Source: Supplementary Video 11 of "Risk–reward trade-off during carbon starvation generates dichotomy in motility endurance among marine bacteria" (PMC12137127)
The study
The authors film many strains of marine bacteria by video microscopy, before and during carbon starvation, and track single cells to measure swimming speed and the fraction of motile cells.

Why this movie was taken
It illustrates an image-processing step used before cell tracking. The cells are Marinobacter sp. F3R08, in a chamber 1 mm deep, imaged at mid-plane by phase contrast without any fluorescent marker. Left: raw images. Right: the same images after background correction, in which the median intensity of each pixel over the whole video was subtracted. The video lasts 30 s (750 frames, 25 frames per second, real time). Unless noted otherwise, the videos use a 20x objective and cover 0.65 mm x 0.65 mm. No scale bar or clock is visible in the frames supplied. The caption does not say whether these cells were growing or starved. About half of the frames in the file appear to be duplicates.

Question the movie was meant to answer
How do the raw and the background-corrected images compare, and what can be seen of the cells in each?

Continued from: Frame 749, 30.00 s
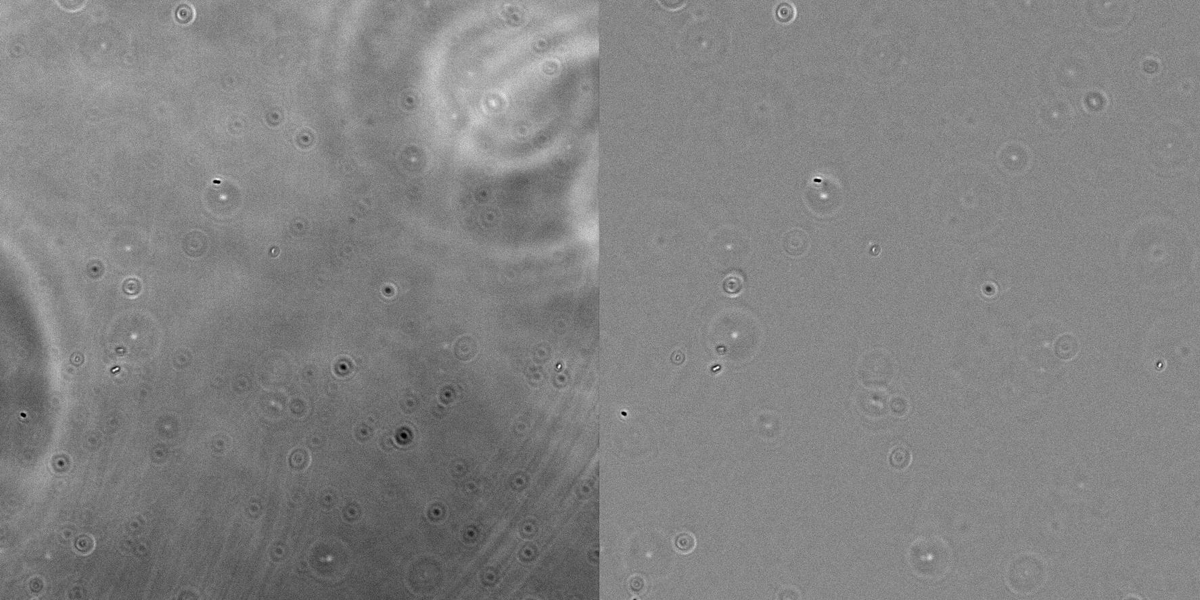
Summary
*Marinobacter* probably swims with an ion-driven polar flagellum, known from other work (PMC3035377 for a relative) and unseen here. In this dilute suspension, a few cells run while most barely travel. Runners cover about 60–140 µm/s in projection, and some hold nearly constant speed for seconds; the fastest varies by only about a tenth over 5 s. Others travel at 20–50 µm/s, including one near 40 µm/s from about 15 to 29 s, and a few rods creep at 4–10 µm/s. Opposed headings exclude shared flow as the cause of running.

Swimming is sometimes interrupted, most clearly in one cell followed from about 2.6 to 16 s. It stalls near 3.5 s, restarts after 5.2 s, reverses just after 8 s, stops again by 8.8 s and sets off after 10.8 s. Cells also turn in depth, for example near 17.85 s, and one swims nearly level at 28–30 s after crossing the field from the right edge.

Between early and late frames, most non-runners shift some 5–30 µm, typically about 18 µm toward the lower edge. Beneath their Brownian motion lies a drift near 0.6 µm/s, from fluid or stage, while the fixed rings do not move at all.

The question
The movie answers this clearly. Raw images mix cells with uneven shading, large arcs and many dark-centred rings that never move. Subtraction removes these and keeps both sharp rods and ringed, defocused cells, as at 0.00, 7.62, 15.08 and 22.14 s. The gain is clearest at 30.00 s, when a running rod inside a dark background patch stands out on even grey.

Retention does not prove motility: slow drift and tumbling also let non-swimmers survive. The correction also has a cost for the slowest cells, which can lose up to a quarter of their contrast and leave a faint dark ghost, as beside a bright ringed cell at 0.00 s; runners lose none. A cell that held perfectly still would vanish with the dirt, but free cells drift, and walls lie half a millimetre away, so few are probably lost here. Very faint, defocused cells remain hard to follow. Growth state cannot be judged.

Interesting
1. *Wide speed range in one medium.* Runners, intermediates and creepers coexist, perhaps through differences in motor energy or flagella. I am confident of the variation, less of exact speeds, because motion in depth lowers the projected speed. Three-dimensional tracking, with membrane-potential dyes and flagellar stain, would test this.

2. *Stops, restarts and a reversal in one cell.* After 8 s it retraced its path at about 50 µm/s, then stood still for about 2 s. Motor reversal is likely, and both standstills look like true pauses because its ring size did not change, as swimming along the optical axis would make it do. Swimming pauses are reported in other bacteria (PMC8478464). Fast three-dimensional tracking with labelled flagella, or tethered-cell motor recordings, would show what the motor does.

3. *Slow rods that swing as they advance.* They exceed diffusion and the shared drift, and one shuttles several micrometres back and forth along its axis between 6.5 and 9.6 s, so weak propulsion with reversals is likely. Damaged flagella or low motor energy are guesses, and Brownian rotation may explain the swinging. High-speed imaging of body wobble, with killed cells and a motor-inhibitor control, would test this.

